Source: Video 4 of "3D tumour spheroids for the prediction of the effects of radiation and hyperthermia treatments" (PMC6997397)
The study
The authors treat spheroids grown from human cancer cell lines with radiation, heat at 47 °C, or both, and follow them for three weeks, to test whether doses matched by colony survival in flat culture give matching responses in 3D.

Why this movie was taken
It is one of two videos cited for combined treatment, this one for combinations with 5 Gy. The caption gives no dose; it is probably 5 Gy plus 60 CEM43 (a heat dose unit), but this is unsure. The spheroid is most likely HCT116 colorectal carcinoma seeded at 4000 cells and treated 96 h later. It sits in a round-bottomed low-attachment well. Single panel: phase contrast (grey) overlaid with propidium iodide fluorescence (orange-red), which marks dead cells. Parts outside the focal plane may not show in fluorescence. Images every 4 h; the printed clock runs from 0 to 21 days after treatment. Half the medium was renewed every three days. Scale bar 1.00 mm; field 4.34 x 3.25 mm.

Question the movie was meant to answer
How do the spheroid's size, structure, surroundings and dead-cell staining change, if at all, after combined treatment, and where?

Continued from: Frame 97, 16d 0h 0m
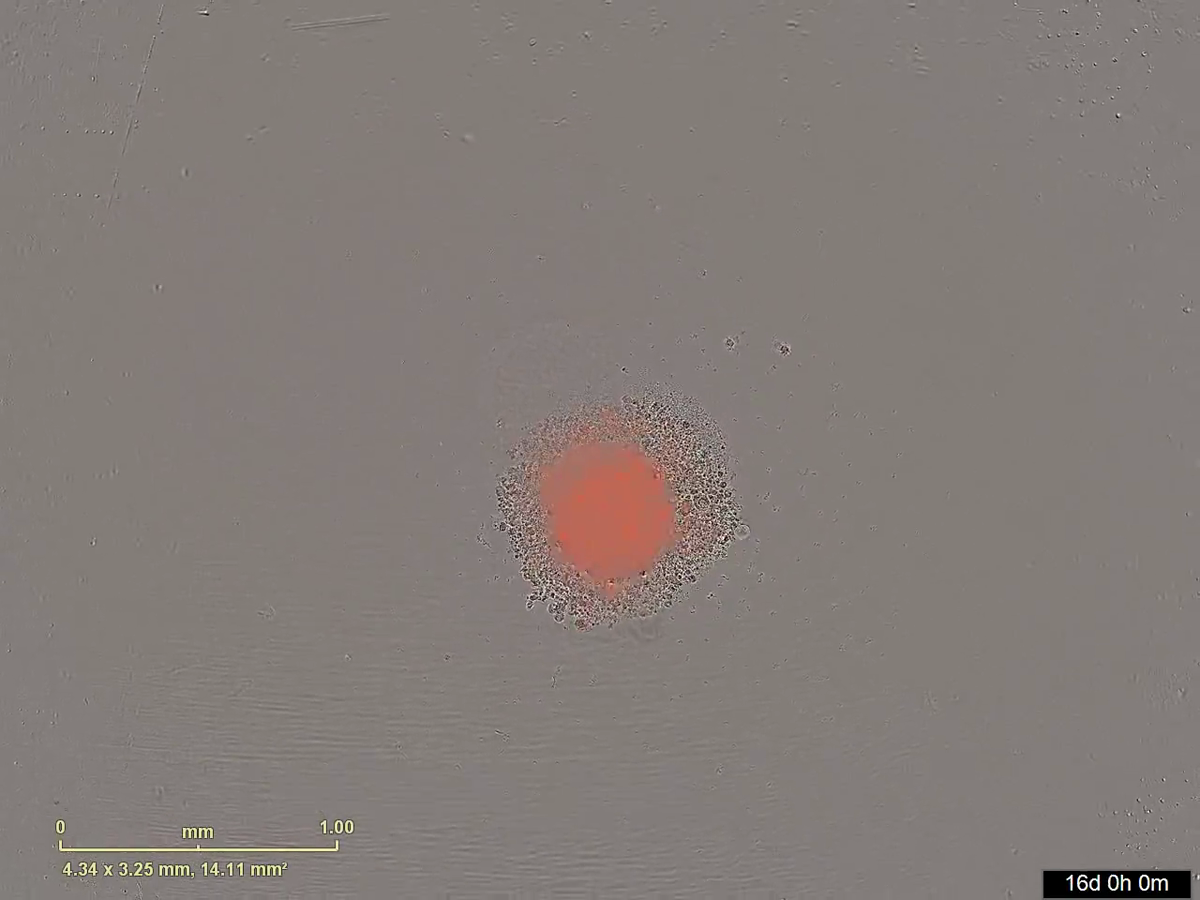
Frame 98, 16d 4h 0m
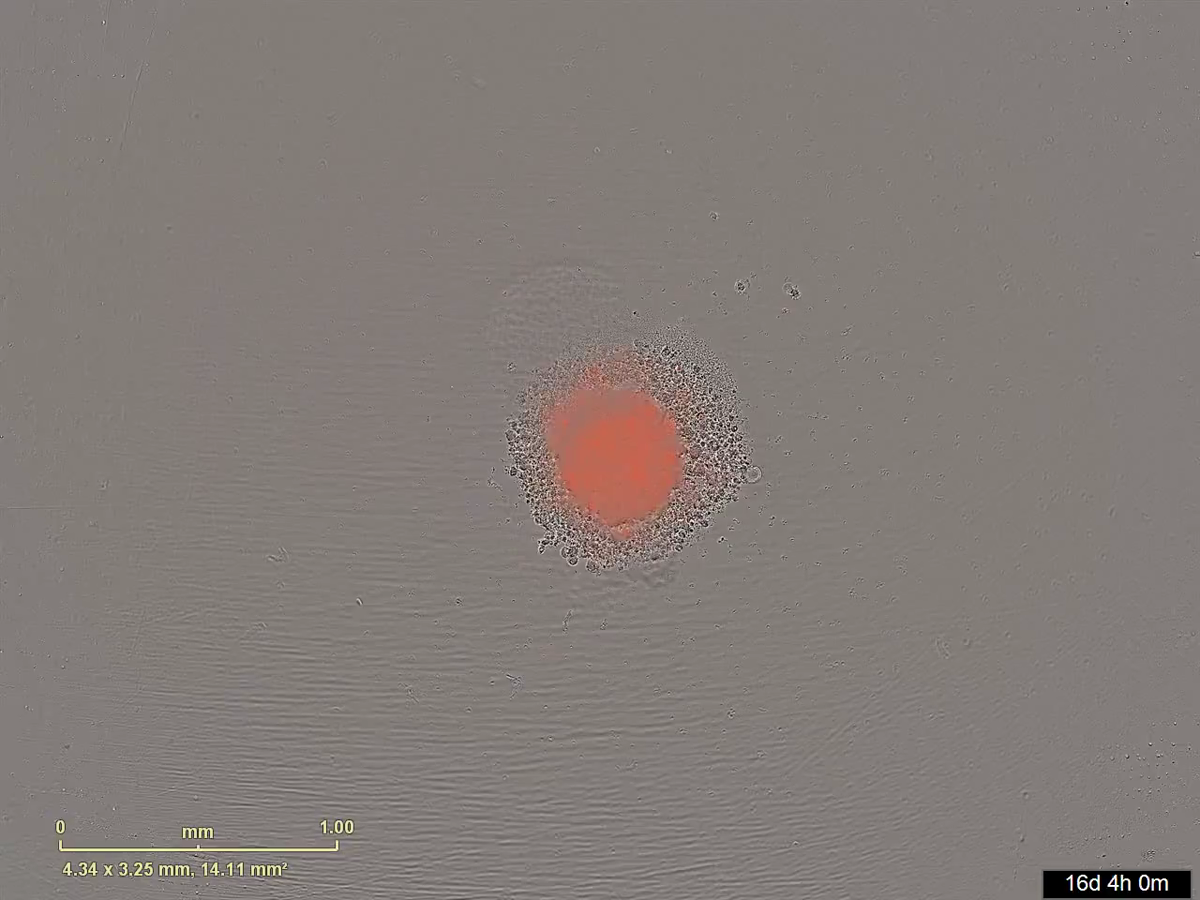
The dead spheroid neither regrows nor visibly loses bulk over these four hours, so its breakdown remains slow. The compact propidium iodide-stained body stays slightly under 0.5 mm across and the collar about 0.87 mm. The paler stained shoulder persists on the frayed flank, which makes a momentary blur less likely and fits weakened dead tissue that has slumped or tilted. Mass and nearby debris shift together by about 0.2 mm, so the plate moved and the cells did not migrate.

Stain weakens among the rounded lumps at the collar's edge, including the one that had swollen, and in the blunted flank. DNA loss could do this, but the loss coincides with the plate's shift and a sharper focus, so an optical cause is likelier over so short a time. The swollen lump keeps most of its larger size, near 45 µm, which still fits a dead remnant; the viability of the others remains open, though none enlarges.

The vesicle-like body keeps its place and size without taking up visible dye. This argues against a drifting bubble, but not against a swollen remnant or enlarged cell.

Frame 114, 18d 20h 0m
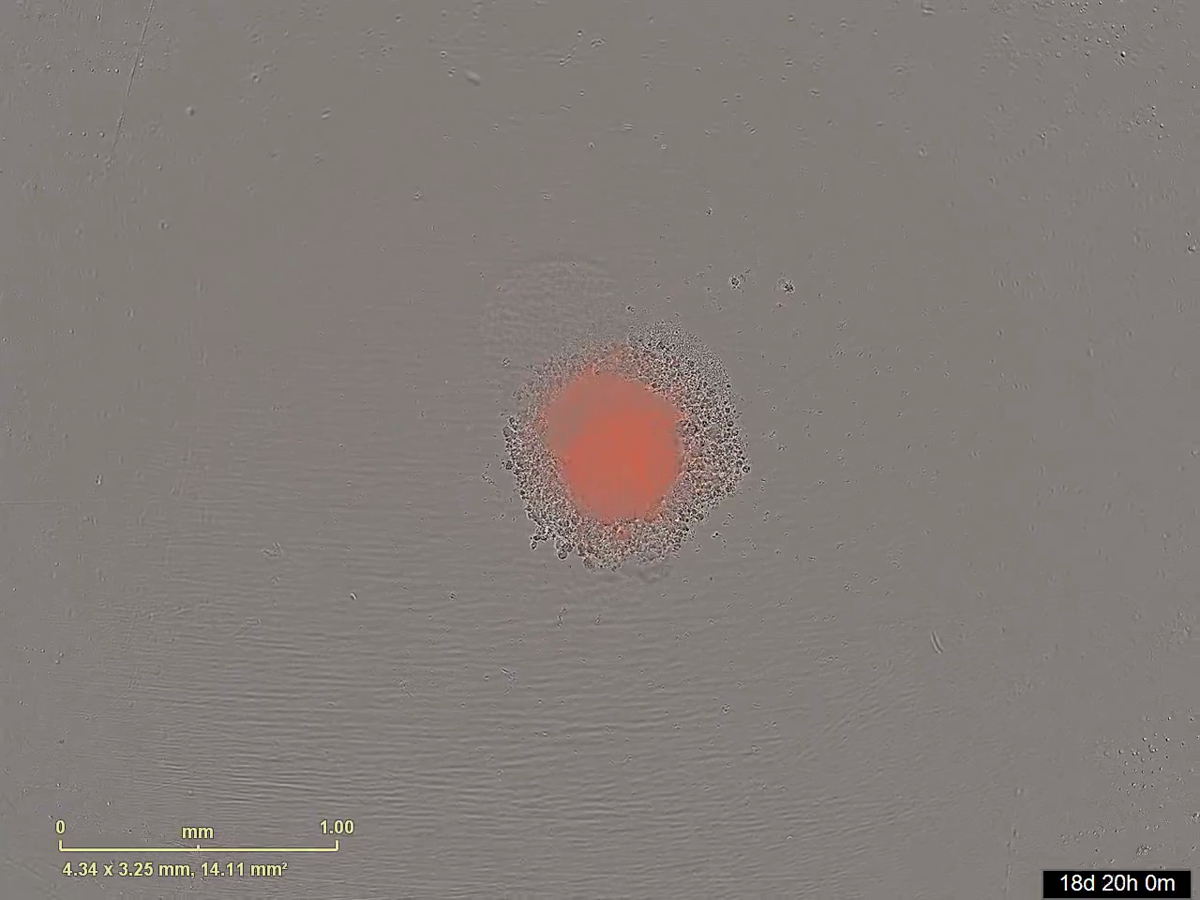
The dead spheroid is probably slumping or tilting as its weakened tissue gives way, rather than regrowing. The paler stained shoulder on the frayed flank gradually widens and covers ground that held looser speckles, so the stained body now spans about 0.53 by 0.59 mm. This larger outline is all propidium iodide-positive and the collar stays near 0.88 mm, so displaced dead tissue explains it better than new cells. The shoulder's smooth, blurred stain suggests that it lies out of focus, which could exaggerate its spread. A stained corner also sharpens beside it, probably through the same uneven deformation.

The vesicle-like body persists to day 17, then is gone by 17d 12h, leaving only small dark grains at the collar's edge. It probably ruptured or detached, which fits a fragile swollen remnant better than a surviving enlarged cell, although a late death is possible. The other rounded lumps have not expanded, and still no unstained colony appears.

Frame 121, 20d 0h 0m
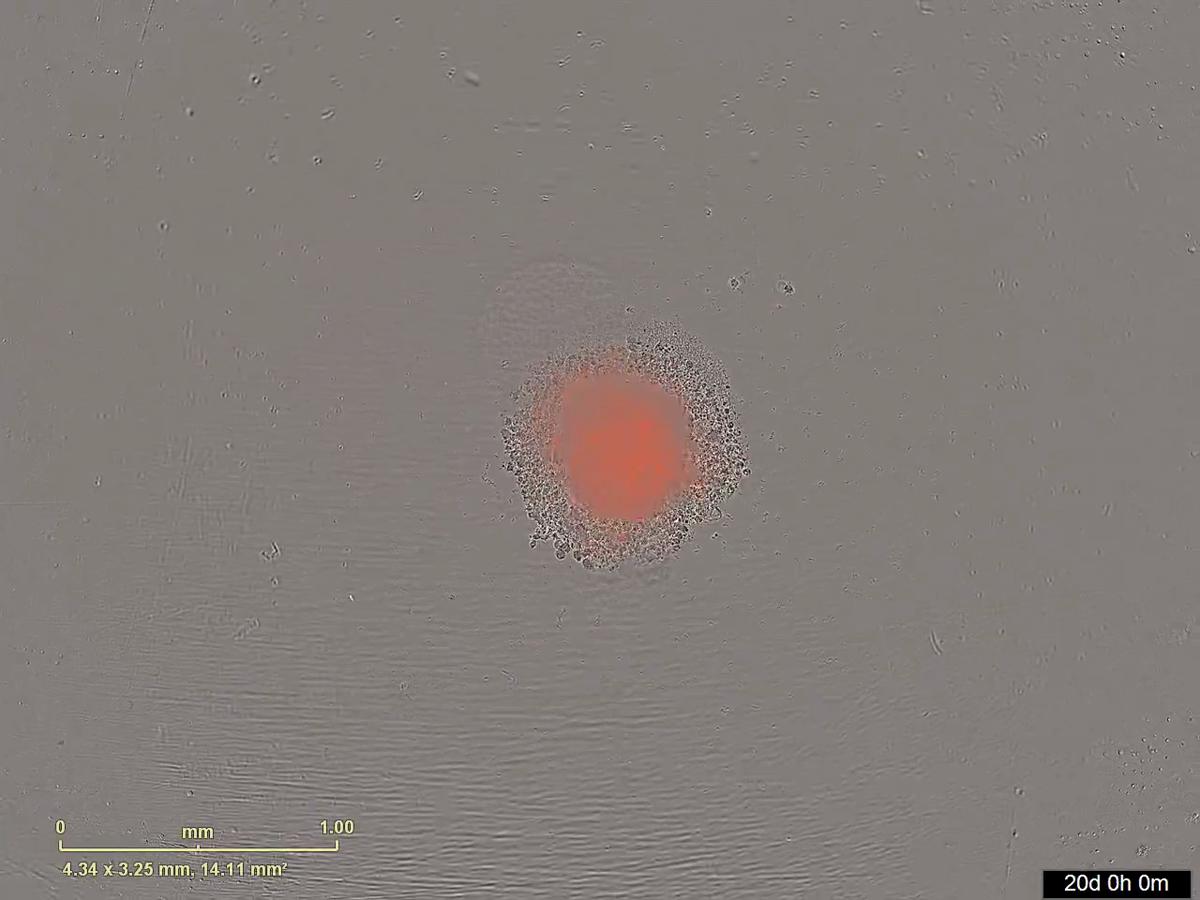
The dead spheroid's slumped shoulder is now coming apart, as expected of weakened dead tissue and not of a regrowing lobe. Over these 28 hours the shoulder's propidium iodide signal gradually pales, and its smooth edge gives way to scattered stained specks in the adjoining collar. On the opposite flank, the corner that had sharpened blunts from about 19d 8h and its margin turns diffuse, with stained specks beyond it. Dead cells there are probably separating as their last junctions and matrix fail, while nuclear DNA continues to degrade.

The most strongly stained part remains compact, roughly 0.45 mm across, and the collar stays near 0.88 mm, so material is probably moving from body to collar without net growth. Collar grains remain sharp, which argues against a general loss of focus, but the taller body could have tilted or settled out of the focal plane. A clear, unstained, vesicle-like outline, roughly 50 µm wide, bulges from the collar's edge near the blunted corner at the end, after another showed briefly close by at 19d 16h; like the earlier one it is probably a swollen remnant or blister. The rounded lumps neither enlarge nor multiply visibly, and twenty days after treatment no expanding colony has appeared, although a few dormant survivors cannot be excluded.

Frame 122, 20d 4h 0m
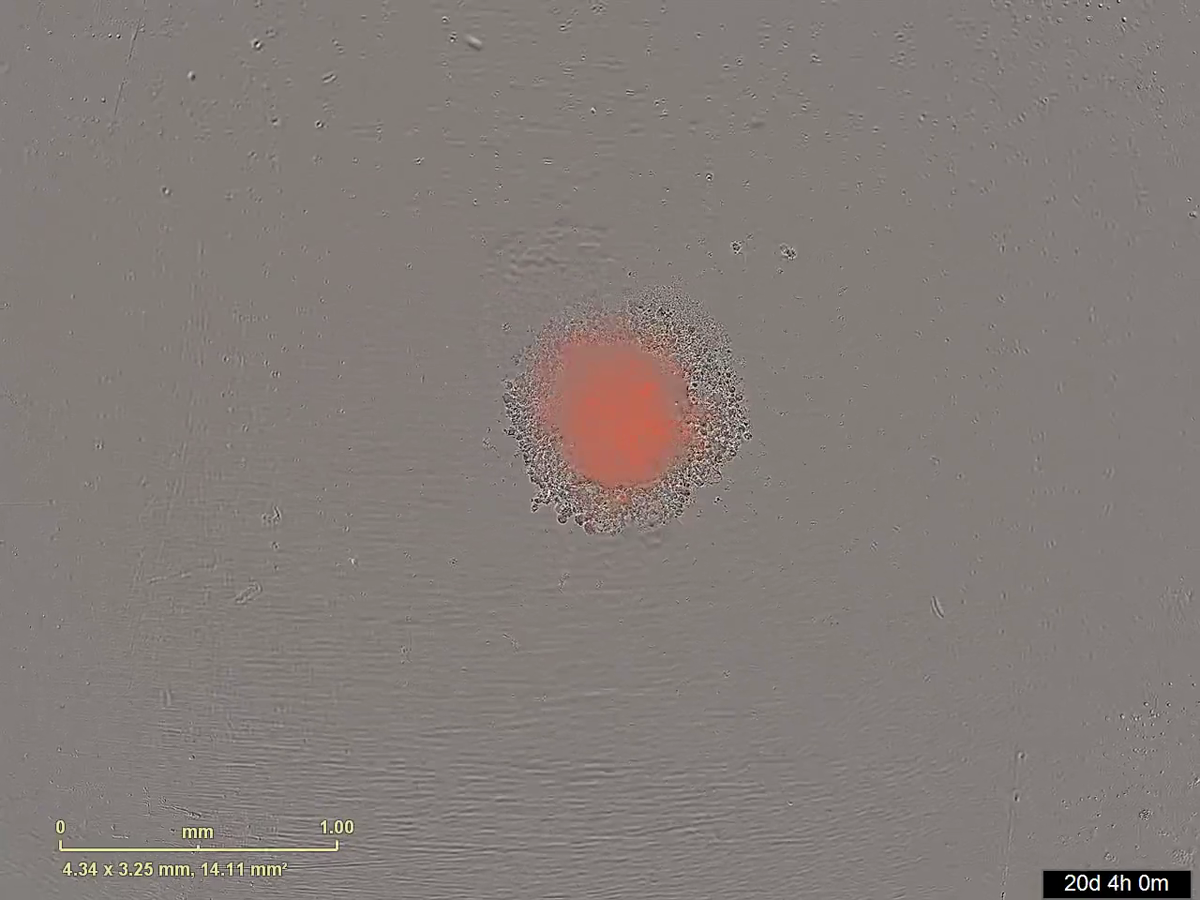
The dead spheroid barely changes over these four hours, so its disintegration remains a process of days, without any burst of loss or regrowth. The most strongly propidium iodide-stained part stays about 0.45 mm across and the collar about 0.88 mm, while the paler shoulder persists beside the body. Stained specks look slightly more distinct in the inner collar, next to the blunted corner and along the shoulder. They are probably nuclei of dead cells already parting from the mass, more clearly resolved after a slight focus change, rather than cells that have just died.

The rounded lumps at the collar's edge keep their places and sizes, so they again give no sign of proliferating, although this is too short an interval to exclude slow-cycling or dormant survivors. The mass and the two stationary clumps shift together by about 0.12 mm, so the plate moved and the cells did not migrate.

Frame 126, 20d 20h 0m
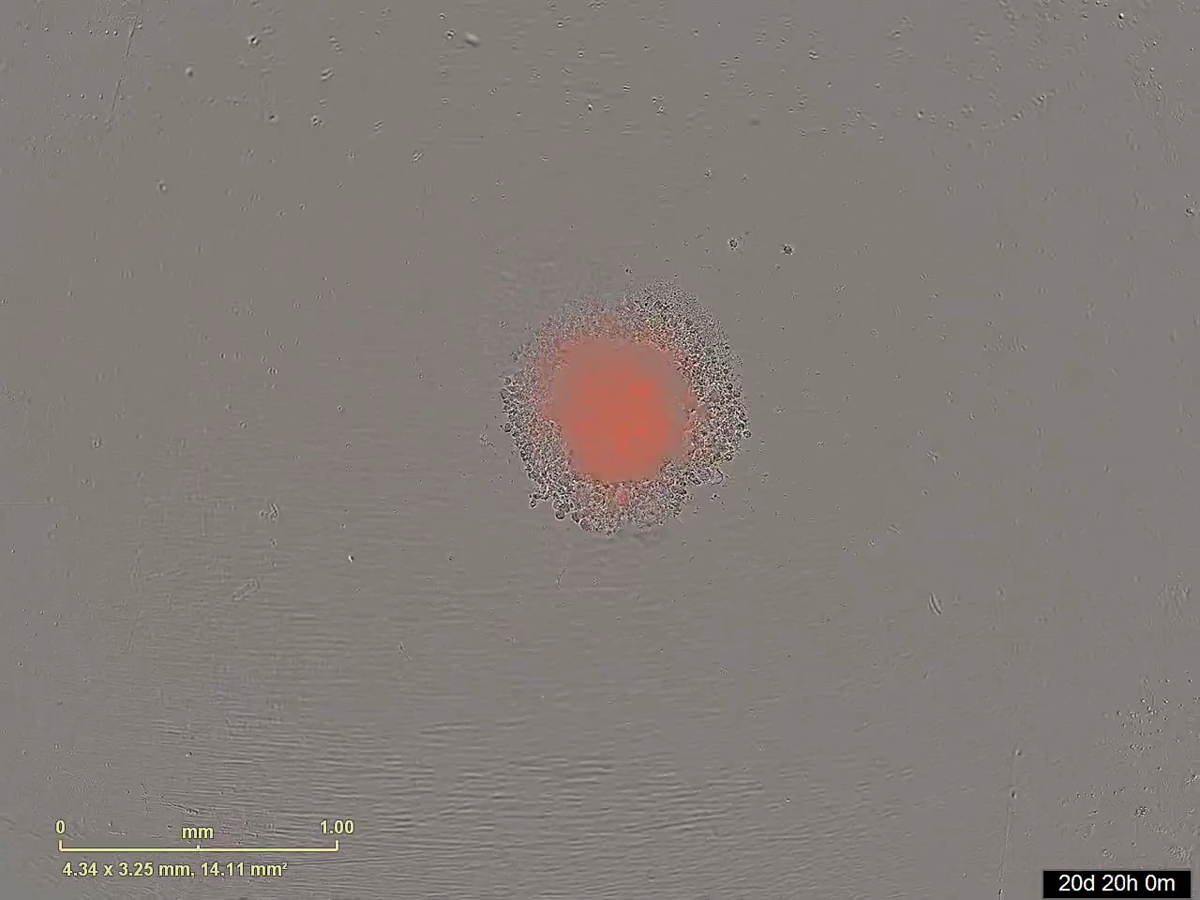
The dead spheroid holds nearly still over these 16 hours, with no measurable loss of bulk, no regrowth and no clear new shedding. The most strongly propidium iodide-stained part stays about 0.45 mm across and the collar near 0.88 mm. A small stained clump in the inner collar looks more compact and separate by the end, but it has sat at the same place, with similar stain, throughout the past days. It is therefore probably a group of dead cells that came loose earlier and still keeps its DNA, now resolved more sharply, rather than a fresh detachment.

The pale, vesicle-like outline at the collar's outer edge, roughly 50 µm wide, has been present since 20d 0h and persists here without visible dye. Like the earlier ones, it could be a swollen remnant, a blister or an enlarged cell. Neither it nor the neighbouring rounded lumps form an expanding colony, so nearly three weeks after treatment any survivors remain too few or too inactive to see.

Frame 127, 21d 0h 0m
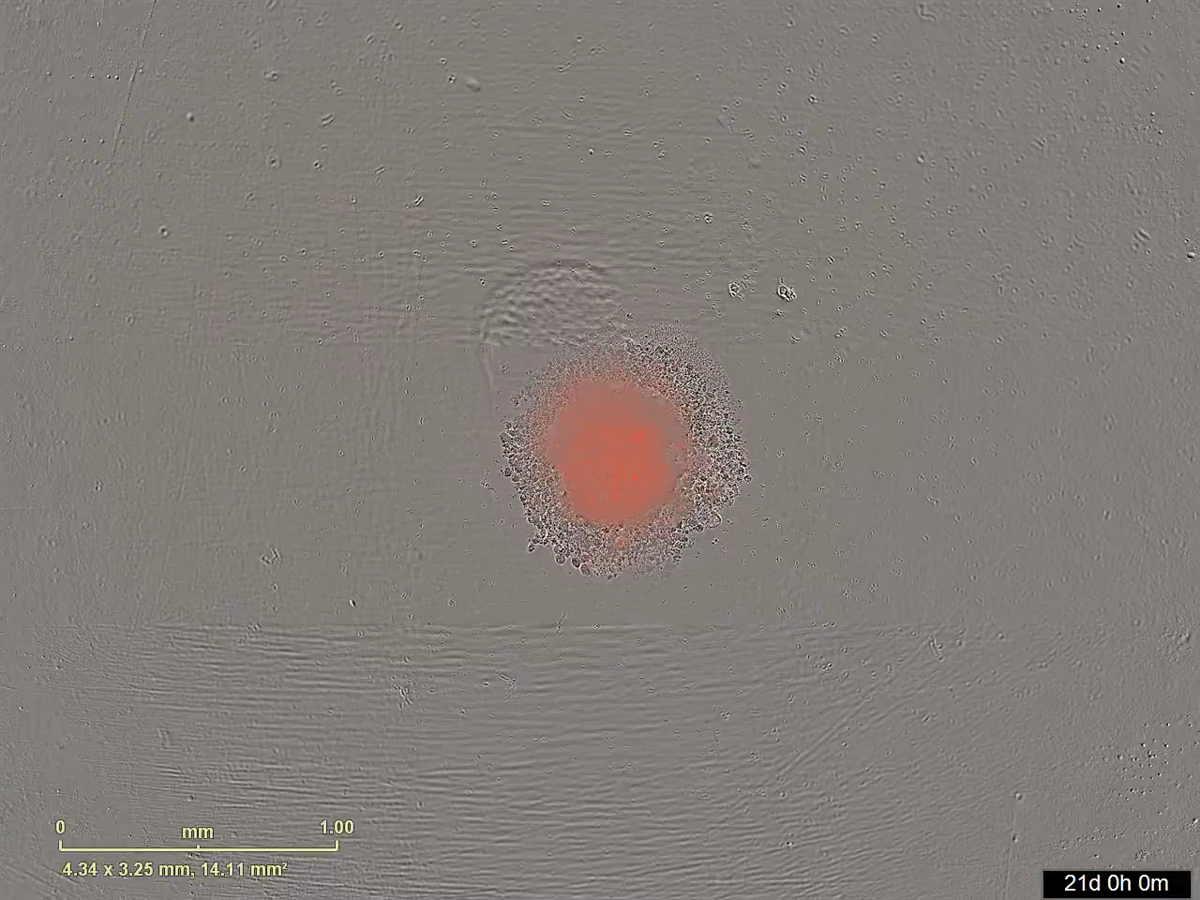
The dead spheroid ends the three weeks without regrowth and almost unchanged from four hours before. The most strongly propidium iodide-stained part stays about 0.45 mm across and the collar about 0.88 mm. The stained clump in the inner collar keeps its place; it looks slightly fainter, probably through a focus change. The vesicle-like outline persists without enlarging or taking up visible dye. The rippled patch beside the mass is not outgrowing cells: it lies where the apron lay at time zero, has shown faintly since, and stood out similarly at 19d 20h, so it is probably residue or an optical feature of the plate. Mass and stationary clumps shift together by about 0.15 mm, again plate movement.

Overall, the stained body took up most of its dye within about two days, stained most strongly at about a week, then faded by roughly a quarter while it wore down from about 0.63 mm and its collar spread. That fits early, widespread killing followed by slow disintegration. Heat may have caused most of it, with radiation eliminating survivors, but without single-treatment controls this movie cannot separate them. No expanding colony appeared, but dormant survivors remain possible.

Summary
This tumour spheroid, probably HCT116 cells held together by their junctions, was killed through most of its visible body and then disintegrated slowly. Loose, rounded cells ringed it by 4 h, and a faint rim was already visible at time zero. Propidium iodide, which enters cells through leaky membranes, rose through the body from 4–8 h, reached the margin within 16 h and gained most of its strength in about two days. It then crept up to a maximum at about 7–8 days and faded by roughly a quarter by day 21. Early death would fit protein and membrane damage by heat, but slow dye entry also contributes; radiation-damaged cells may have died later after failed mitosis, and the movie cannot show either route.

The stained body measured about 0.63 mm at 2d 16h. It then eroded unevenly, to about 0.56 mm by day 8 and 0.45 mm for its most strongly stained part at day 21. Meanwhile its largely unstained granular collar spread from about 0.74 to 0.88 mm. Dead cells probably lost their junctions and crumbled in place while their DNA degraded. A paler stained shoulder, clear by day 16, suggests slumping. No expanding colony appeared.

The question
The compact body shrinks, loses its smooth outline and becomes surrounded by a widening granular collar. Dead-cell staining is weak at 0d 0h, strong across the body by 2d 16h, and strongest there around 7–8 d. By 16d 4h it is weaker and uneven, with a paler shoulder and scattered specks in the inner collar; by 21d 0h it is paler and more diffuse. Overall extent increases, but through spreading debris, not visible regrowth.

The movie answers the descriptive question clearly in outline. It answers only partly how deep death lies and whether collar cells live, because staining depends on focus. It cannot separate heat from radiation without controls, and shedding of dead cells is also known after radiotherapy alone (PMC12056507). Three weeks may be too short to exclude late regrowth; other spheroid assays follow cultures for 60 days (PMC8269038).

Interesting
Where the stain lies may matter more than how early it appears. Another spheroid of this study also wears a loose fringe at 4 h and gains dye over its first day, but only in a centre about 0.45 mm wide within an outline of 0.77 mm, and it later enlarges. Here stain spans about 0.6 mm of a 0.7 mm mass by 16 h, and nothing regrows. A living rim in the other spheroid is the likely difference; dye access or thickness could also matter. Moderate confidence. Test with confocal live/dead staining of sectioned or cleared spheroids at 24 h, with heat-only and radiation-only controls.

Most of the collar stays dye-poor for three weeks. It could be DNA-poor fragments, cells whose DNA has degraded, or a mixture hiding dormant survivors. I favour fragments, with moderate confidence. Test by collecting collar and body separately for a live-cell esterase dye, a permeant DNA stain and replating for colonies.

Rounded bodies at the collar's edge change without dividing. A pale one shrinks from about 60 to 40 µm and darkens between 8d 12h and 10d 16h; a lump of about 35 µm swells to nearly 50 µm and stains at 15d 4h–8h; a clear vesicle appears abruptly at 15d 16h and is gone by 17d 12h. They could be swollen remnants and membrane blisters, or giant radiation-damaged cells dying late. Low to moderate confidence in remnants. Test with membrane and DNA dyes, then sectioning or electron microscopy.

